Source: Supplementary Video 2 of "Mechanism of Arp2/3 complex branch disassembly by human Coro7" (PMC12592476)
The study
The authors use purified proteins, cryo-EM and cultured cells to ask how human Coro7, a member of the coronin family, acts on Arp2/3 complex and on the branched actin filaments it makes. In a branch, Arp2/3 complex joins a daughter filament to the side of a mother filament.

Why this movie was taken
It is the control without Coro7 for a set of movies with different Coro7 constructs. There are no cells. Fluorescent rabbit skeletal muscle actin filaments, grown from biotinylated seeds fixed to a coverslip through neutravidin, were given branches using Arp2/3 complex and the activator N-WASP WCA, and imaged by TIRF microscopy in a microfluidic flow cell. Branches align with the flow. Buffer flow rises from 25 to 200 µL per min at 522 s, raising the estimated force on a branch about 2 µm long from about 0.05 to 0.45 pN. Single panel, cyan and magenta; actin was labelled with Alexa 488 or Alexa 647, but the text does not say which colour marks mother filaments or branches. About 6 s between frames; printed clock 0 to 1748 s; scale bar 2 µm.

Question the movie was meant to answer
Without Coro7, what happens to the branches over time, before and after the flow is increased?

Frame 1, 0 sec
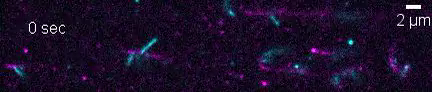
This is a purified system in which an actin branch is held only by its junction. Arp2/3 complex, switched on by N-WASP WCA, binds the side of a mother filament and nucleates a daughter, typically at about 70°. The complex stays at the base, capping the daughter's pointed end while its barbed end can grow. Other work shows that Arp2/3 complex hydrolyses ATP and releases phosphate as branches age, which weakens the junction, and that pulling speeds its failure. Here biotinylated seeds anchor the mothers while flow drags on the daughters, so a lost branch should be swept away. Without Coro7, the movie should report the junction's intrinsic lifetime, first at about 0.05 pN and later at about 0.45 pN.

At the start, branched assemblies are present. Several filaments run roughly along the chamber, and segments carrying the other actin label join them at an angle; the clearest filament bears a straight, oblique segment. I take the long filaments as mothers and the angled segments as daughters, though the colour assignment is not given. Several daughters are not yet aligned by flow. Blurred arcs are probably filaments swinging within the shallow TIRF field, while compact spots may be seeds or short fragments. One frame cannot show whether any junction is failing.

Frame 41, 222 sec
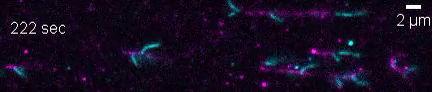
Over these 222 s the Arp2/3 junctions hold: I can follow the clear branch sites throughout and see no definite debranching at the low force. The filaments do reorient early, between about 30 and 50 s. The clearest daughter stands straight and oblique, near 45° to the flow, until 38 s; by 44 s it has bent over to below 30° and stays curved downstream, anchored at its base. In the same period the farthest-downstream filament sweeps into a hook and the upper mother's daughter changes sides. Several assemblies turning together suggests that drag rose, perhaps as the low flow settled, although no step is stated here. Drag of roughly 0.05 pN can plausibly bend an actin filament without breaking its junction. The daughter stays about 2.6 µm long, so it is not elongating visibly.

The upper mother's daughter returns to its first side by 178 s from nearly the same base, so that mother probably rolls about its tether. On the clearest mother, the haze beside the short daughter sharpens at 100 s into a separate trailing strand, so a third daughter probably sits there.

Other daughters blur and sharpen without net loss, most likely as thermal motion carries them through the shallow TIRF field. Some second-label segments continue in line with a mother's downstream end and are probably later barbed-end growth rather than daughters.

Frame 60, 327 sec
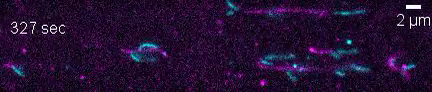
The Arp2/3 junctions continue to resist the low drag: I still see no definite debranching by 327 s. The clearest daughter now arches downstream over its mother. On the opposite side, the short daughter keeps its base while the haze beside it trails farther along the flow, as expected if the third daughter lies there. Filament bending and pivoting probably absorb the motion while the junctions hold.

One site could be mistaken for loss. On the long mother in the lower group, a daughter based just beyond the bright spot is sharp at 277 s, absent at 289 s and back from 305 s. A similar segment on the opposite side is sharp at 289, 311 and 327 s. Its base lies nearly 2 µm farther upstream, so these are more likely two opposed daughters coming into focus in turn than one daughter lost or flipped. Mother rolling could still drive the alternation by lifting one as it lowers the other.

Elsewhere, segments blur and sharpen again, supporting thermal motion within the TIRF field rather than detachment.

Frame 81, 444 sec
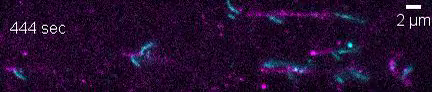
The Arp2/3 junctions still hold at the low force, with no definite debranching by 444 s. The clearest daughter, arched downstream over its mother for most of the interval, is straighter and oblique again at 444 s with its base still in place. Its bending is therefore reversible: low drag biases the daughter's shape, but thermal bending and rolling of the mother probably still compete with it.

The uncertain site on the long lower mother now resolves as two daughters. The one based just beyond the bright spot is visible on and off from about 339 to 388 s, the opposed one is sharp at 394 s, and at 438 s both are sharp in the same frame, on opposite sides and with bases nearly 2 µm apart. A single daughter flipping from side to side would not give two separate bases, so these are two retained branches that drift in and out of focus.

On the filament at the neighbouring compact spot, the daughter and the downstream segment nearly vanish at 405 s, yet both are back by 411 s and clear at 444 s, so they had moved out of the TIRF field rather than detached.

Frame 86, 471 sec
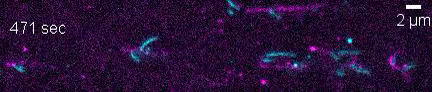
The Arp2/3 junctions still hold at low force, with no definite debranching by 471 s. The clearest pair of daughters stays rooted on opposite sides of their mother, the longer one oblique with its tip curving downstream.

On the lower mother, the broad, blurred daughter signal resolves by 471 s into a long strand lying nearly parallel to the mother and a shorter piece closer to its upstream end, a pair that has also been distinct at earlier moments. Two neighbouring daughters that usually blur together is my best guess, but one flexible filament caught in two positions could look similar. Of the two opposed daughters farther along, the upstream one is visible at 449 and 455 s and both are weak at 471 s, as they have been before.

The upper mother's downstream extension is missing at 471 s, along with the mother's far end, while the daughter nearer the seed sharpens. The extension also dimmed strongly at 422 and 433 s and returned within one frame each time, so its end has probably lifted out of the TIRF field again; breakage can be judged only if it stays away.

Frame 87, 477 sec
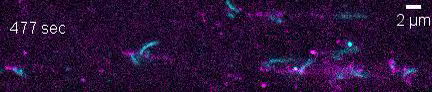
The Arp2/3 junctions still hold at low force, and this 6 s step answers the breakage question left open at 471 s. The upper mother's downstream extension is back at 477 s, in line with its mother, so its end had lifted out of the TIRF field. The mother itself is now dimmer and patchier, consistent with its height still fluctuating.

On the long lower mother, the daughter based just beyond the bright spot also returns, projecting obliquely, so its fading was not debranching. Farther downstream, that mother's label spreads into a broad haze and the nearby daughters tilt or blur. The filament probably swept sideways during the exposure, carrying its daughters with it. The two strands near its upstream end blur together again, though their earlier separations still favour two daughters.

The clearest pair keeps both bases. At about 0.05 pN, thermal motion changes which parts are visible from frame to frame without visibly detaching branches.

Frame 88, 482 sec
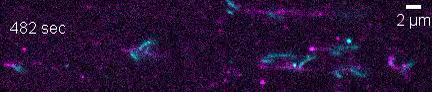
The Arp2/3 junctions still hold at low force, with no definite debranching in this 6 s step, 40 s before the flow rises. The long lower mother's downstream haze has nearly gone, yet its two far daughters remain close to where they were and look more distinct. That stretch of mother has probably lifted or moved too fast to register, and the persistence of its daughters argues against breakage. The daughter based just beyond the bright spot keeps its base while its outer part bends downstream.

The upper mother sharpens into a nearly continuous line as its downstream extension dims, another reversal of the kind seen before. The compact spot above the lower mother still anchors a faint mother strand that leads downstream to the neighbouring second-label segment, as it has since the start, so the spot probably marks the seed of a separate, tethered mother.

The clearest pair blurs but stays at its branch site. The farthest-downstream assembly keeps the hook it has held since about 33 s. So lasting a bend is unlikely to be thermal; the filament may be held near its bend with its arms trailing downstream.

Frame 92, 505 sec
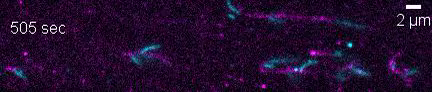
The Arp2/3 junctions still hold at low force, with no definite debranching by 505 s, 17 s before the flow rises. The two opposed daughters on the long lower mother again take turns: the upstream one shows at 488 s, the one beyond the bright spot at 493 s, little of either at 499 s, and the latter again by 505 s. Exchange within one frame interval argues against loss and regrowth, and each reappears at its own base, so a rolling or tilting mother probably brings them into the TIRF field alternately.

That mother's downstream stretch is faintly visible again at 488 and 493 s, confirming that it had not broken.

The filament at the neighbouring compact spot can be read more finely: its second-label signal splits into two segments at 488 s, then lies in line with the mother at 493 s, so it probably includes a barbed-end extension as well as a daughter. Its outer part is missing at 505 s, too briefly to call loss.

The clearest daughter arches, then straightens, with its base in place.

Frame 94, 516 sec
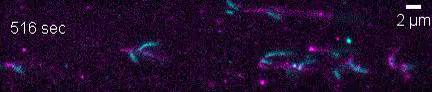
The Arp2/3 junctions reach the end of the low-force period intact: at 516 s, 6 s before the flow rises, I still see no definite debranching. On the upper mother, the daughter that lay almost along its filament at 505 s pivots out to an oblique angle by 510 s and stays there. Drag of about 0.05 pN therefore does not hold it in line, and thermal motion probably still sets much of its orientation.

On the clearest mother, a trailing strand shows beside the shorter daughter at 510 s, probably the third daughter coming into focus, and only the short oblique piece is clear again at 516 s. The longer daughter stays arched; the bases hold. Both opposed daughters on the lower mother are weak at 510 s and return faintly at 516 s, on their own sides. Near that mother's upstream end, the haze again resolves into a long strand and a shorter piece. This recurring pattern favours two daughters, without proving it.

The upper mother's downstream extension is almost invisible at 516 s, as it has been before. Its absence should not be counted as a loss when the force rises.

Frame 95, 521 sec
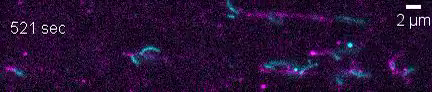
The Arp2/3 junctions enter the force step with no definite debranching: the clock reads 521 s, 1 s before the stated flow increase, so this frame is effectively the last low-force baseline. The upper mother's downstream extension is back in line beyond its end, confirming that its near-absence at 516 s was movement out of the TIRF field.

On the clearest mother, the longer daughter now arches more strongly, its tip turning back toward the mother, while both visible bases hold. On the lower mother, the long strand lies closer to its mother, which reads as a sharper line, and the shorter piece remains near the upstream end. The daughter based just beyond the bright spot is sharp again and projects obliquely, so it enters the high-force period still attached.

Seeds and filaments all shift sideways together, so that common displacement is the field moving, not filaments responding. The bending could be an early effect of faster flow, but it is within the earlier thermal range, and the upper mother's daughter blurs rather than aligning sharply.

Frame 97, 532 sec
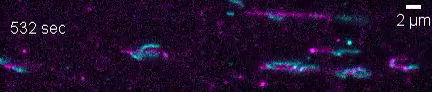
The Arp2/3 junctions survive the first roughly 10 s of higher force: the daughters swing into line with the flow and I see no definite debranching. Drag near 0.45 pN now outweighs most of the thermal swinging. By 527 s, 5 s after the step, the clearest mother lies straighter downstream, and its third daughter comes steadily into view as a strand trailing along it beside the short oblique one. The longer daughter's arch flattens on the other side. Because this realignment is shared across assemblies and holds at 532 s, it is a flow response. The last baseline's strong arch was therefore probably thermal.

On the lower mother, the oblique segment beyond the bright spot folds downstream, and the far daughters draw in alongside their filament. The neighbouring filament's second-label segment straightens into line, the farthest-downstream hook's branched arm turns downstream while its bend stays, and a strand from outside the field swings into view beside the farthest-upstream assembly.

The junctions or daughter bases probably bend to allow this alignment. Each daughter now pulls more steadily on its Arp2/3 complex, so the force-dependent lifetime test has begun.

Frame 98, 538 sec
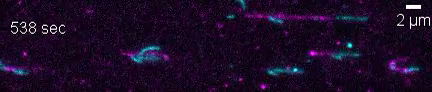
The first large loss after the force step involves a whole mother filament rather than a single Arp2/3 junction. Between 532 and 538 s the long lower mother disappears along its length, taking its two far daughters and the opposed daughters beside the bright spot with it. Mothers elsewhere keep their signal, so bleaching is unlikely. The simplest reading is that the mother broke near its seed or came off its tether and flow swept it away, branches still attached. A lift out of the TIRF field, which this filament has shown before, remains possible until later frames show whether it stays away.

A second-label strand still lies where the mother's upstream part was, reaching just past the bright spot. If the mother is truly gone, something else holds this strand: perhaps a remnant of the mother too short to see, or its own contact with the coverslip.

The clearest mother keeps its three daughters, and the upper mother keeps its oblique daughter while its extension sharpens in line, so I see no definite junction failure there.

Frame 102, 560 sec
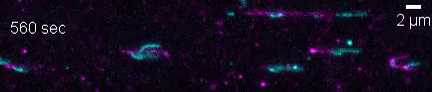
The remaining Arp2/3 junctions withstand another 22 s of higher drag: I see no definite debranching by 560 s. The long lower mother stays absent throughout, so breakage or tether loss is now much likelier than a lift out of the TIRF field. The forked second-label strand left behind keeps its shape and place, with a trace of mother label at its upstream end. A short, tethered mother stump may therefore still carry these daughters, the rest having severed farther downstream.

Higher force limits but does not abolish motion. At the neighbouring compact spot, the short daughter switches sides at 543 s and returns by 549 s, probably as its mother rolls. The upper mother's daughter turns from oblique to nearly in line, while on the clearest mother the longer daughter, the short oblique one and the strand trailing beside it stay swept downstream with their bases held.

The farthest-downstream hook remains curled at this drag too, with both arms now trailing downstream from its bend. A filament held near the bend, by its seed or a second surface contact, would take that shape.

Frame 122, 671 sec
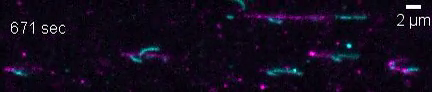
The first plausible losses at individual junctions appear about a minute into the higher force. On the clearest mother, the third daughter, trailing beside the short oblique one, is still there at 582 s, gone in one step at 588 s, and stays away through 671 s. The mother stays continuous past the site, and the arched and short daughters keep their bases and lengths. Since this strand had already been seen as a separate filament at low force, debranching is the best reading; severing close to its base would look the same, but loss of the short daughter's outer part would not fit.

One frame earlier, between 577 and 582 s, the strand that swung into view beside the farthest-upstream assembly when the flow rose also disappears for good, while the neighbouring daughter stays. Its base is outside the field, so breakage or tether loss remains possible.

Elsewhere, daughters hold: the upper mother's swings between in line and oblique, the forked strand and the compact spot's branch persist, and the long lower mother never returns. These two losses nearly coincide, but on separate assemblies and with the other branches unaffected, as expected if drag speeds random junction failure.

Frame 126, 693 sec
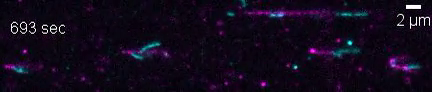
The forked strand left when the long lower mother disappeared is now lost as well, in one abrupt step between 682 and 688 s, and it is still missing at 693 s. Its long and short arms go together, along with the trace of mother label at the upstream end. Two independent Arp2/3 failures within 6 s are unlikely, so a shared attachment probably gave way: the mother stump broke or came off its tether, carrying its daughters with it. If the fork was instead a branched daughter, one junction failure at its base could look the same, so I would not count this as clear debranching.

The bright spot stays exactly in place, so it is probably bound to the coverslip and is not the branch-base landmark I used earlier.

Other junctions hold. The clearest pair keeps both daughters, the compact spot's branch remains, and the upper mother's daughter swings from oblique to nearly in line. The losses remain scattered in time.

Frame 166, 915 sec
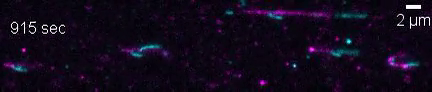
The surviving Arp2/3 junctions tolerate nearly four more minutes of high drag: I see no definite debranching between 693 and 915 s. Daughters remain on the clearest mother, the upper mother, the compact spot's filament and the farthest-upstream assembly, with no clear change in length. The forked strand never returns, confirming its loss.

In the clearest pair, the longer daughter arches by 765 s and lies nearly parallel to its mother from 843 s, with a short oblique stretch still rising from its base. Its bend is now concentrated near the junction, as expected when flow aligns the free part while the base resists. A slow roll of the mother could also flatten its projection, so this need not mean a weakening junction. The upper mother's daughter almost vanishes at 876 s but is back at 915 s, so it did not detach.

After about 390 s at roughly 0.45 pN, several junctions persist despite earlier losses. Such a spread could come from random failure or from different loads and nucleotide states; so few branches cannot separate these.

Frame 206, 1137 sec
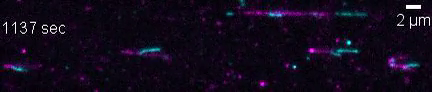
Another individual Arp2/3 junction appears to have failed, almost 10 minutes into the higher force. In the clearest pair, the shorter daughter keeps its base and length through 1104 s but is entirely gone in one step at 1110 s and still missing at 1137 s, while the mother stays continuous past the site and the longer daughter remains rooted. Mother breakage or tether loss would have carried off more than this one daughter, and bleaching is unlikely because the neighbour stays bright. Debranching fits best, although severing close to the base would look the same, and a roll out of the TIRF field is excluded only if it stays away.

The longer daughter, about 2.6 µm against about 1.4 µm, should feel more drag, yet it outlasts the shorter one. That fits random failure, or junctions differing in nucleotide state, rather than a fixed breaking force. It looks straighter and more oblique at 1137 s, perhaps because its mother rolled.

The other assemblies keep their daughters, with only small swings in orientation.

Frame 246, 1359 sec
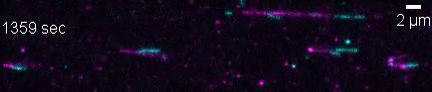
The surviving Arp2/3 junctions hold for another 222 s: I see no new debranching by 1359 s, about 14 minutes into the higher force. The shorter daughter of the clearest pair never returns, while its mother remains continuous past the site. A roll out of the TIRF field is now unlikely, so debranching remains the best reading, though severing close to its base would look the same.

The longer daughter settles nearly parallel to its mother by 1209 s and mostly stays there, with a short oblique rise at its base. Its more oblique pose at 1137 s was therefore temporary, probably a roll of the mother rather than a change at the junction.

The upper mother's daughter fades almost into its filament at 1287 s, then is oblique again at 1359 s, still attached. The compact spot's branch, the hook and the farthest-upstream daughter also persist. Some junctions thus resist this load for many minutes, despite the earlier losses.

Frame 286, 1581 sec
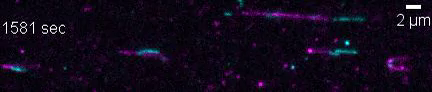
Another second-label filament is lost about 16 minutes into the higher force, this time from the farthest-downstream hook. The segment along one arm of the hook keeps its length and position through 1504 s, is gone in one step at 1509 s and stays away through 1581 s. The hook itself stays curled in place, so its surface attachment survived, and other segments keep their signal, which argues against bleaching. Failure of an Arp2/3 junction is the best reading. At low force this segment left the arm obliquely, and mother label reaches up to about 1 µm past where it began, both before and after the loss, as expected if it had been attached to the side rather than grown on the end. Severing close to its base would look much the same, so I count this as probable debranching.

Elsewhere the junctions hold. The clearest mother's longer daughter stays rooted, the upper mother's daughter alternates between oblique and nearly in line, and the branches at the compact spot and farthest upstream persist. Losses remain sparse and scattered, consistent with slow, random failure at this load.

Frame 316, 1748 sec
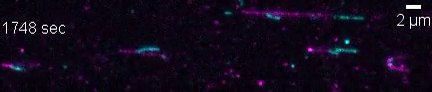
The remaining Arp2/3 junctions last to the end of the movie: I see no new debranching by 1748 s, about 20 minutes into the higher force. The clearest mother's longer daughter turns more oblique by 1665 s, then returns to lie beside its mother by 1692 s, while the upper mother's daughter keeps alternating. Both stay rooted, so the filaments still pivot or roll without the junctions letting go. The daughters at the compact spot and farthest upstream also persist, with no clear shortening. The hook's missing segment never returns, confirming its loss, with junction failure likelier than severing.

Overall, without Coro7 I saw no definite debranching at low force, then three single-branch losses at high force, about 1, 10 and 16 minutes after the step, besides the larger assemblies that broke away. Single branches therefore detach slowly, if at all. Drag probably promoted these losses, but branches also aged, so this movie cannot separate force from nucleotide state, or show what Coro7 changes.

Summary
Arp2/3 complex holds each daughter filament to the side of a mother, so in flow the junction carries the drag on its daughter. From 0 to 521 s, at about 0.05 pN, the branches I could follow kept their bases. Several assemblies reoriented together between about 30 and 50 s, perhaps as the flow settled; after that, thermal motion bent, swung and defocused daughters, and apparent losses reversed. Within 5 to 10 s of the flow increase at 522 s, daughters swung downstream while their junctions held. The long lower mother vanished between 532 and 538 s with its far daughters and the opposed daughters by the bright spot, and the remaining fork went between 682 and 688 s; both losses fit mother breakage or tether failure better than debranching. Three single branches were lost in one step each from mothers that stayed: the clearest mother's third daughter between 582 and 588 s, its short daughter between 1104 and 1110 s, and a segment on the hook between 1504 and 1509 s. A strand at the field edge, its base out of view, went between 577 and 582 s. Several daughters remained at 1748 s.

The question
Without Coro7, branches stay attached at low force with no definite debranching. After the flow rises they align and are lost sporadically, about 1, 10 and 16 minutes later, while several survive about 20 minutes. The low-force result is not surprising: unloaded mammalian ADP-Arp2/3 branches detached at about 1.5 × 10⁻⁴ per second in other work, so only about 8% would go in 522 s (PMC13348673). The movie answers the question partly. Frames at 0, 477 and 521 s show low-force retention, 532 s alignment, and 538 and 688 s losses of larger assemblies. Frames at 582 and 588 s, 1104 and 1110 s, and 1504 and 1509 s bracket the single-branch losses, and 1748 s shows the survivors. There are too few branches for a rate, some losses could be severing near the base, and force rises as branches age, so force and nucleotide state cannot be separated. Coro7's effect requires the companion movies.

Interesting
1. The clearest mother's longer daughter, about 2.6 µm, outlasted its 1.4 µm neighbour by at least 10 minutes, although it should feel more drag. A spread like this is expected even from identical junctions, because survival at constant force is a single exponential in other work (PMC13348673); differing nucleotide states could add to it. The survival difference is clear, but one mother proves little. Survival could be measured against length in many branches of known age, with and without BeFx, which mimics bound phosphate.

2. Daughters alternated between oblique and in-line poses, and the upper mother's daughter changed sides by 44 s and back by 178 s from nearly the same base. The mother probably rolls about its tether, changing the direction of load on the junction. I am moderately confident. A second apparent side switch, on the lower mother, was instead two opposed daughters with bases nearly 2 µm apart, alternating in focus. Mothers tethered at one or several points, imaged in three dimensions, would test rolling.

3. The farthest-downstream filament lay nearly straight at 11 and 28 s, curled into a hook by 33 s and stayed curled through 20 minutes of higher flow. It may be held near its bend, by its seed or a surface contact, with both arms trailing downstream. The persistence is clear; the cause is a guess. Reversing the flow, or using denser surface passivation, would test this.

